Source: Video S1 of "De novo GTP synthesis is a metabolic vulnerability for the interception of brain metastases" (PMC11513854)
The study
The authors grow brain metastasis-initiating cells (BMICs), stem-like tumour cells derived from patients' brain metastases, and test what mycophenolic acid (MPA), a known inhibitor of the enzyme IMPDH, does to them.

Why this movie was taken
It is the vehicle (DMSO) control of an in vitro wound healing assay on BT478, a patient-derived lung BMIC line; a matching movie shows MPA-treated cells. Cells were grown to two monolayers in a two-well silicone insert; removing the insert left a cell-free gap (the 'wound', centre, running top to bottom). The medium contained 2.5% FBS. Single panel, Incucyte, 10x objective: phase contrast (grey) with SYTOX Green (green), a nucleic acid stain that indicates dead cells. Printed clock 0d 0h 0m to 4d 4h 56m, 19 frames, so about 5.6 h apart if evenly spaced. Scale bar 400 µm; field 1.75 x 1.29 mm. Cell line and treatment are inferred from file order, not labelled in the frames.

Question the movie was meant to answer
With vehicle only, what happens over time to the gap, to the cells on either side of it, and to the green signal?

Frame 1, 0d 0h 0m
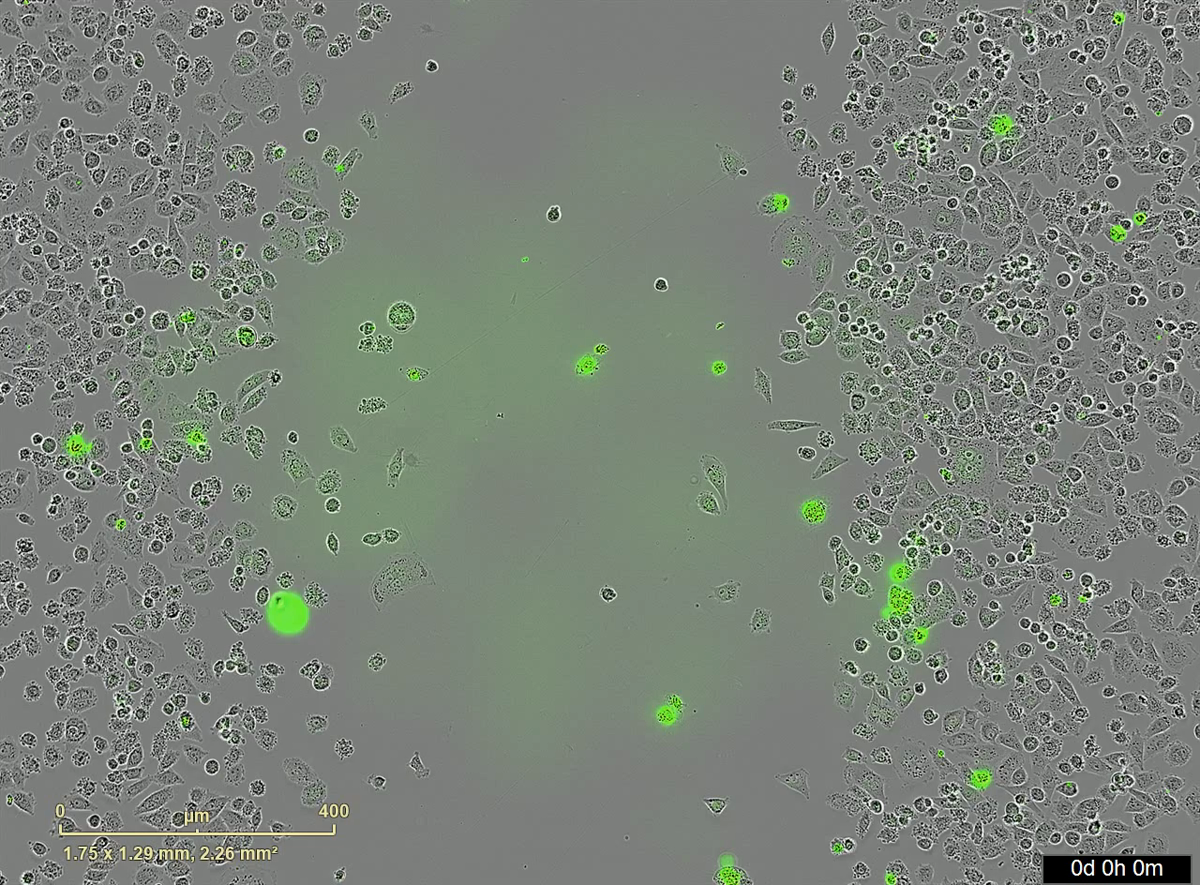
These are lung-derived brain metastasis-initiating cells, stem-like tumour cells with a cleared strip of substrate beside them. Losing neighbours on one side normally lets edge cells extend actin-driven lamellipodia, grip the substrate through integrins and crawl into the space, while division behind them supplies more cells. The reduced serum may slow division but does not exclude it, so gap closure would reflect both. IMPDH catalyses the rate-limiting step of de novo guanine nucleotide synthesis, and GTP feeds RNA and DNA synthesis as well as the Rho-family GTPases that steer motility. With vehicle only, this pathway should be intact, making the movie the baseline for MPA.

At the start, the two populations face each other across roughly 0.7 mm. Neither is a sealed sheet: the cells are loosely packed, more densely on the right bank, and flattened polygonal or spindle cells mix with rounded, granular ones that may be poorly attached, dividing or stressed. A few isolated cells already sit in the gap, probably stragglers from insert removal rather than migrants. SYTOX Green enters only cells whose membrane has failed, and it marks a small minority, so most cells are alive. The diffuse haze in the gap is probably background, not cells.

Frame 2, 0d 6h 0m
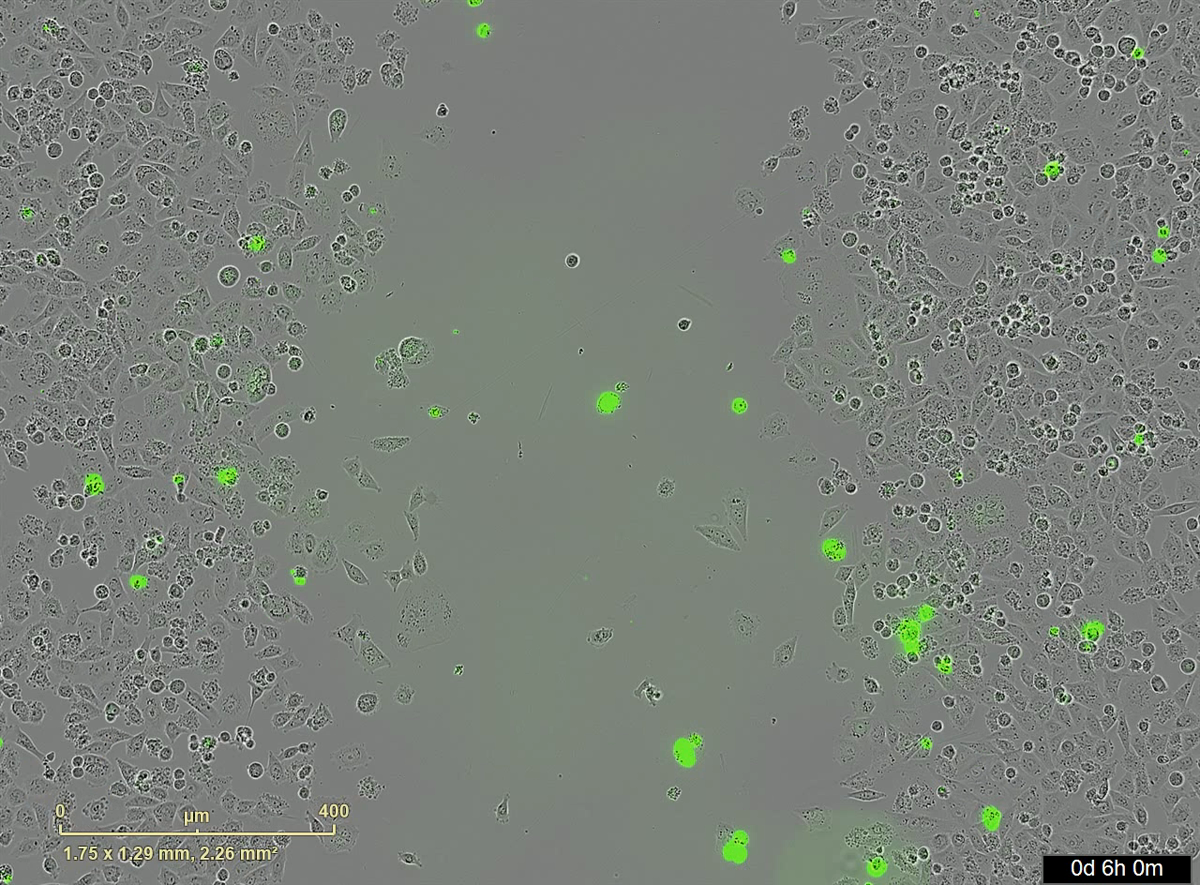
The cells are mainly settling and spreading, with only slight advance into the gap. Along both margins and among the stragglers, many of the rounded, granular cells have flattened into polygonal or spindle shapes, and the large flat cell near the left bank covers more substrate. They are probably building adhesions and actin-rich protrusions after insert removal, a step that normally precedes persistent crawling. So many of the rounded cells noted earlier were probably incompletely spread rather than failing.

Measured against immobile dead cells, which show that the field itself shifted, the banks have gained at most a few tens of micrometres. A few left-side stragglers have changed position or lengthened, but as individuals rather than as a sheet.

SYTOX Green still marks a small minority, mostly the same corpses. Some gap corpses stain more fully, probably as the dye binds more exposed nucleic acid. The large bright sphere at the left margin is gone, so it was probably loosely attached; its loss is not recovery.

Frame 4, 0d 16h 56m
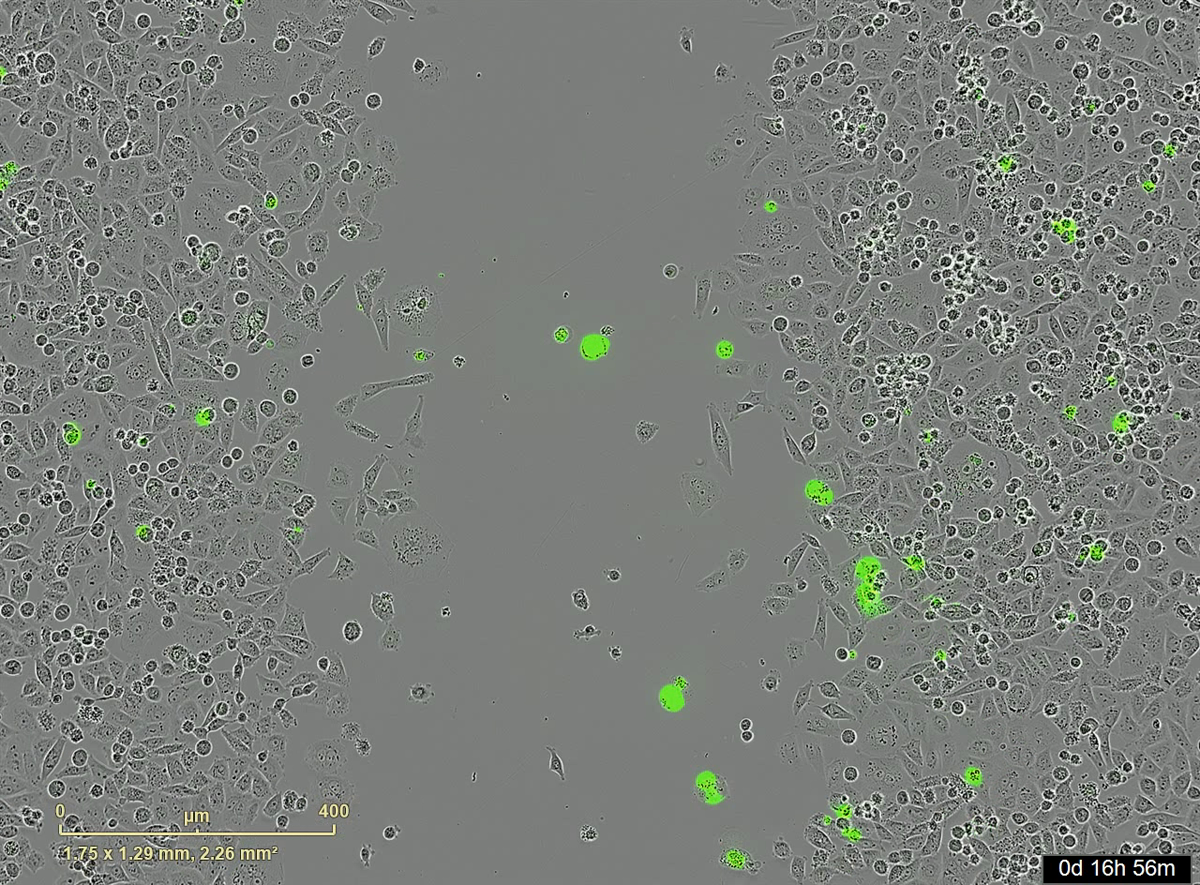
The BT478 cells have moved from spreading to slow gap filling, by both migration and division. Judged against immobile corpses, the right bank has gained roughly 50 to 70 µm: a dead cell once ahead of its upper margin is now among living ones. Its edge cells are loose spindles and polygons, so they probably crawl largely as individuals. The left margin gains less, mostly as cells fill in around stragglers.

Division is now supported in the right half of the gap. One flat straggler rounded up, then gave way to two flattened cells on the same spot, and a nearby spindle became a lasting pair. Cell-cycle progression therefore continues in 2.5% FBS. Two spindle cells changed shape but barely moved, so open space alone does not drive directed crawling.

Behind the right margin, rounded cells gather into clumps, mostly SYTOX-negative; probably crowded, weakly attached cells piling up. SYTOX Green still marks a small minority, with one new corpse in the gap, perhaps drifted in. The haze has faded, supporting background.

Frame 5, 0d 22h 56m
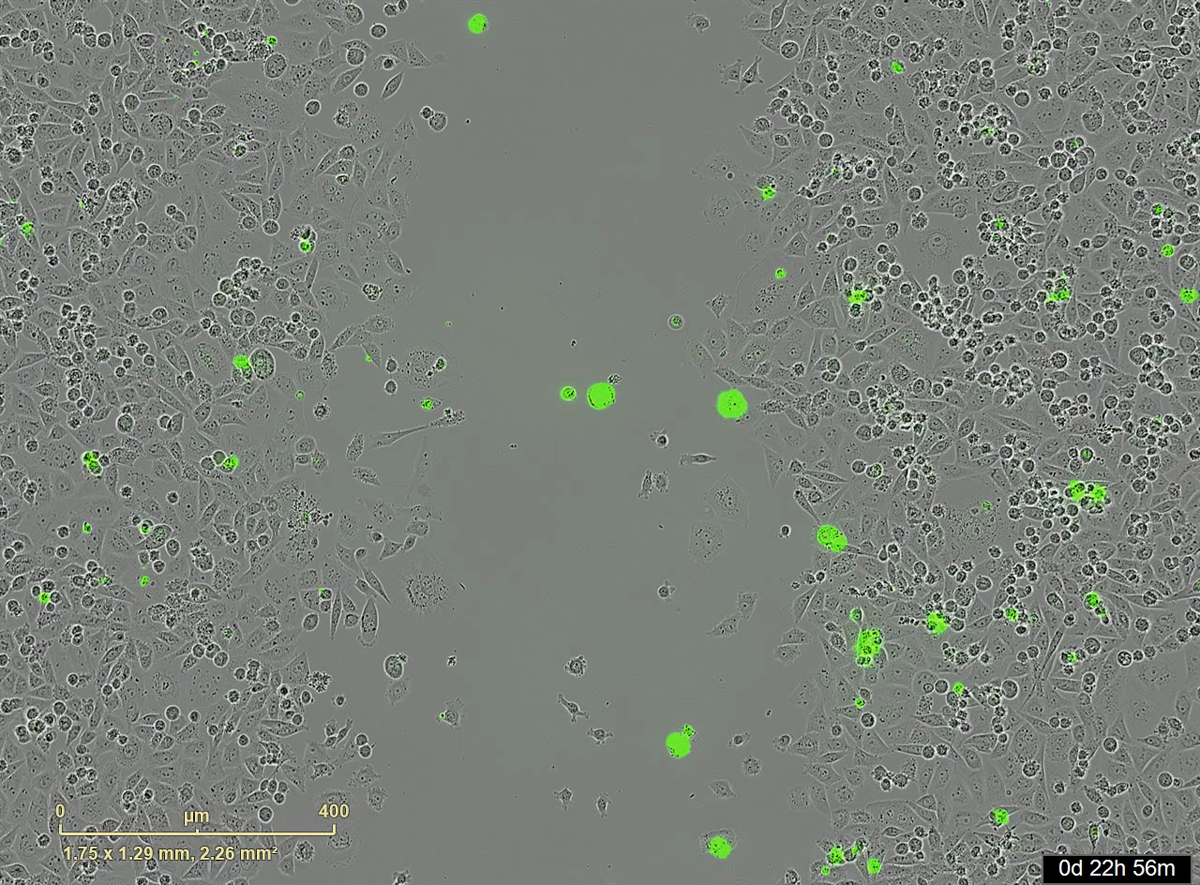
The BT478 cells are filling in and spreading more than advancing. Using immobile corpses to correct for the field shifting, much of the lower right margin has hardly moved. Higher on that bank, elongated cells now reach a corpse that had lain just ahead of them, a local gain of perhaps a few tens of micrometres. The left margin is largely unchanged.

In the right half of the gap, a long spindle has flattened into a broad polygon beside the flat cell already there. It probably exchanged polarised protrusion for adhesion all round, so it spread without travelling. A nearby granular cell has been replaced by a close pair, probably daughters, though no mitosis was caught. Several small stragglers lower in the gap have extended processes.

Behind the right margin, rounded cells remain clumped and mostly exclude SYTOX Green, so piling up still does not mean death. One gap corpse stains over a larger area, while the bright one at the top was brought into view by the shift and is not evidence of new death.

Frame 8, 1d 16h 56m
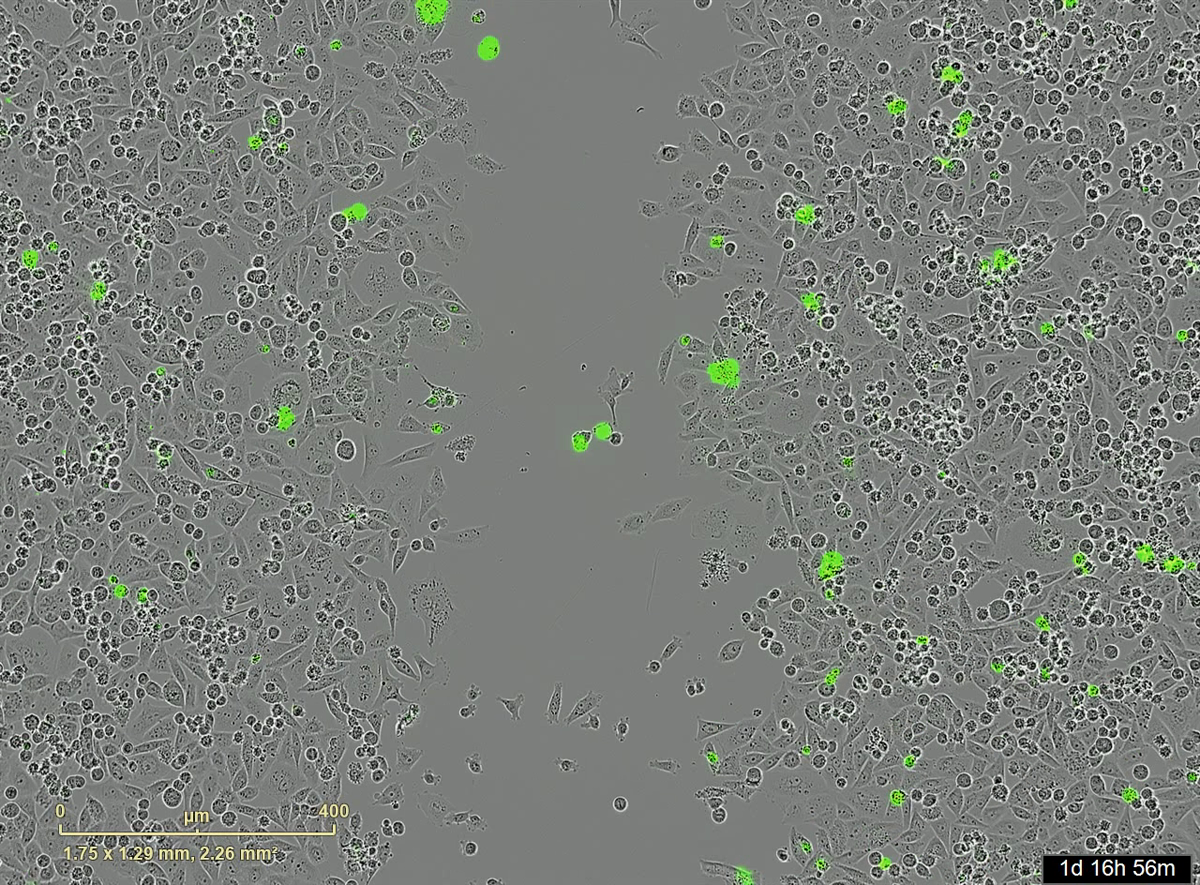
The BT478 cells have begun closing the gap in earnest, from both banks and faster than before. Corrected for field shift, the upper left and right margins have each gained very roughly 60 to 100 µm, and the previously stalled lower right bank now surrounds its edge corpse and reaches the gap's flat cells. The upper gap is near 300 µm. Edge cells remain loosely joined spindles and polygons, so this is probably individual crawling, supplied from behind by division: both banks grow denser while advancing, and bare patches within the right bank fill in. Growth-driven crowding may also push the margins outward.

Rounded cells accumulate on both banks, mostly SYTOX-negative; crowding, weak attachment and mitotic rounding could all contribute. Beside the gap's flat cells, a large sphere became a granular, bleb-like cluster that still excludes SYTOX Green, possibly early apoptosis before membrane failure.

SYTOX-positive cells remain a small minority. Some large gap corpses shifted or disappeared, so they are less reliable landmarks than I assumed, and their loss is not recovery.

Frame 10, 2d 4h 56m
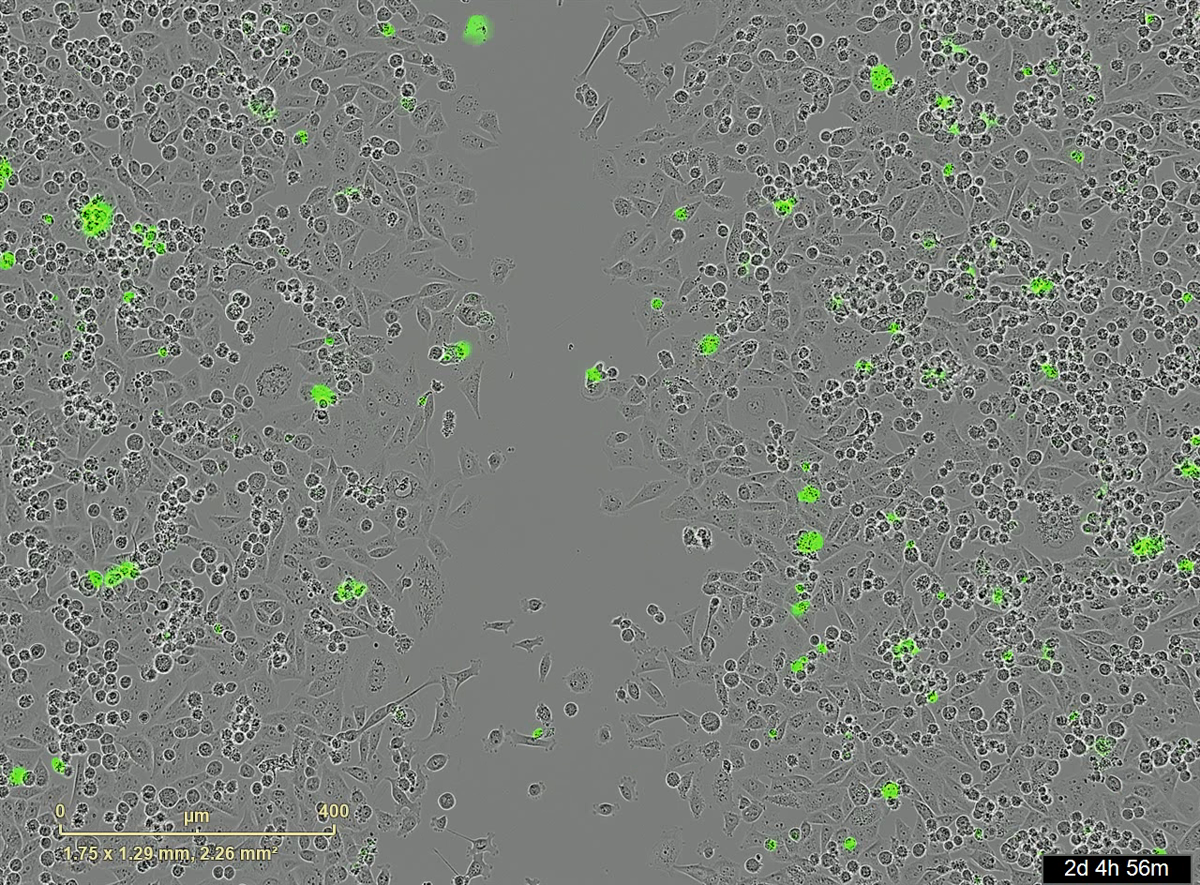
The BT478 cells keep closing the gap, with the right bank now contributing more. Corrected for field shift, it gains roughly 80 µm and the left bank roughly 40 µm in its upper half, so the upper gap has shrunk from about 300 to 170-190 µm. The flat pair ahead of the right bank has hardly moved, yet the advancing margin has drawn level with it, so stragglers are absorbed where they sit. Edge cells remain loosely joined, and some are strongly elongated, including a lower-left cell with a long process, suggesting individual crawling. The lower gap still lags.

Rounded cells pile up further behind both margins, probably because proliferation outpaces available substrate. SYTOX Green shows slightly more clusters, one growing on the left bank, but death remains a small minority beside expansion.

The branched cell in the mid-gap has lost its processes; a partly SYTOX-positive clump now near its site may include it. I cannot trace the bleb-like cluster: rounded, SYTOX-negative cells sit there, so its apoptosis remains unproven.

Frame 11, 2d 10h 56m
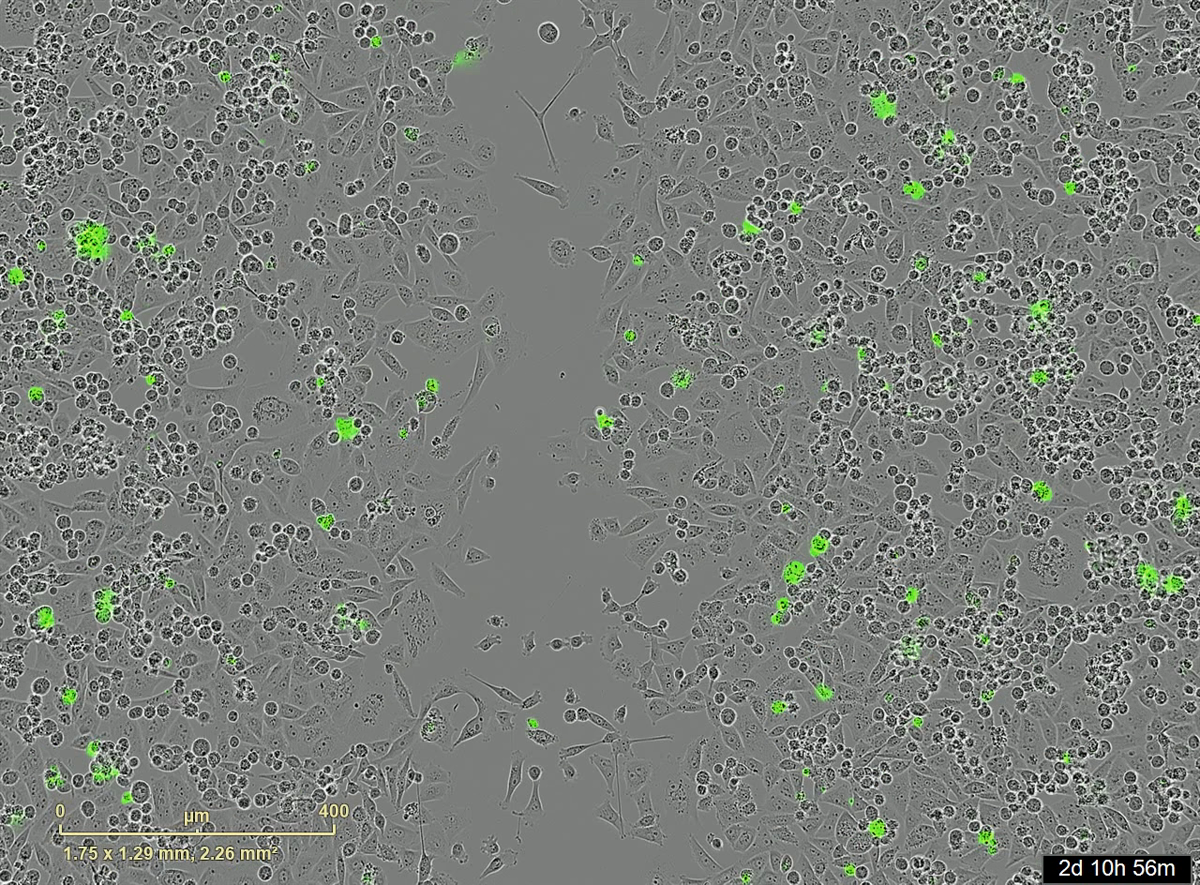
The BT478 cells are still closing the gap, now mainly through single cells entering it. Corrected for field shift, the left bank gains very roughly 30 µm in its upper half, while the right margin hardly moves at mid-height, so its earlier lead was temporary. Near the top, a cell has extended a long forked process well ahead of the right bank, and a spindle, probably one from that margin, lies perhaps 70 µm farther in. Such branching probably reflects Rho-family-guided protrusion with weak neighbour adhesion.

The lower gap no longer simply lags: arched cells from the left and stragglers with long, crossing processes form a loose, incomplete bridge.

Rounded cells stay clumped, yet nearly bare patches remain within the left bank. Lack of substrate therefore cannot alone explain the piling up, as I suggested; weak attachment probably contributes. SYTOX Green still marks a small minority without a clear rise. The dimmer corpse near the top is probably dispersing, not recovering.

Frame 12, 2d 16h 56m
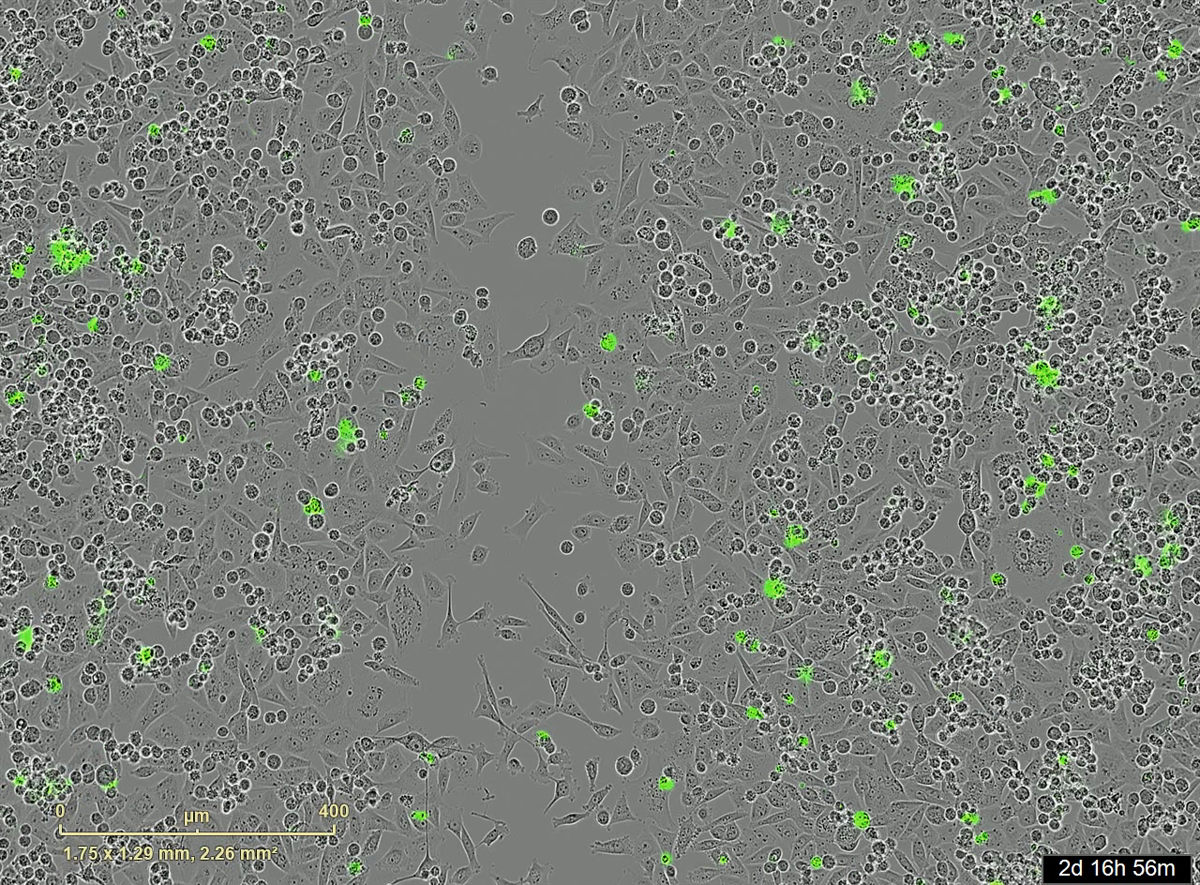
The BT478 cells have resumed closing the gap at mid-height, mainly from the right. Corrected for field shift, this margin gains very roughly 50 to 70 µm, as flattened spindles and polygons spread beyond its edge corpse. The left bank gains less, and scattered cells now nearly connect the two. Weak neighbour contacts probably let leading cells advance separately, leaving an open lattice that division and later arrivals can fill.

Single-cell protrusion is proving reversible. The forked process near the top is gone, so that cell probably retracted or moved. The lower bridge has reorganised rather than sealed: the arched cells have left their site, exposing bare substrate, while long, roughly parallel spindles occupy the gap's centre. My bridge was therefore a transient arrangement.

Behind the right margin, rounded cells remain clumped, mostly SYTOX-negative, despite open patches nearby. SYTOX-positive bodies rise by roughly a third across the field, on both banks, while cell cover grows only slightly, so membrane failure is outpacing spread in this interval. Several of the new ones lie near one large flat cell on the right bank, which itself excludes the dye. Stained cells remain a small minority, and their increase has not stopped expansion.

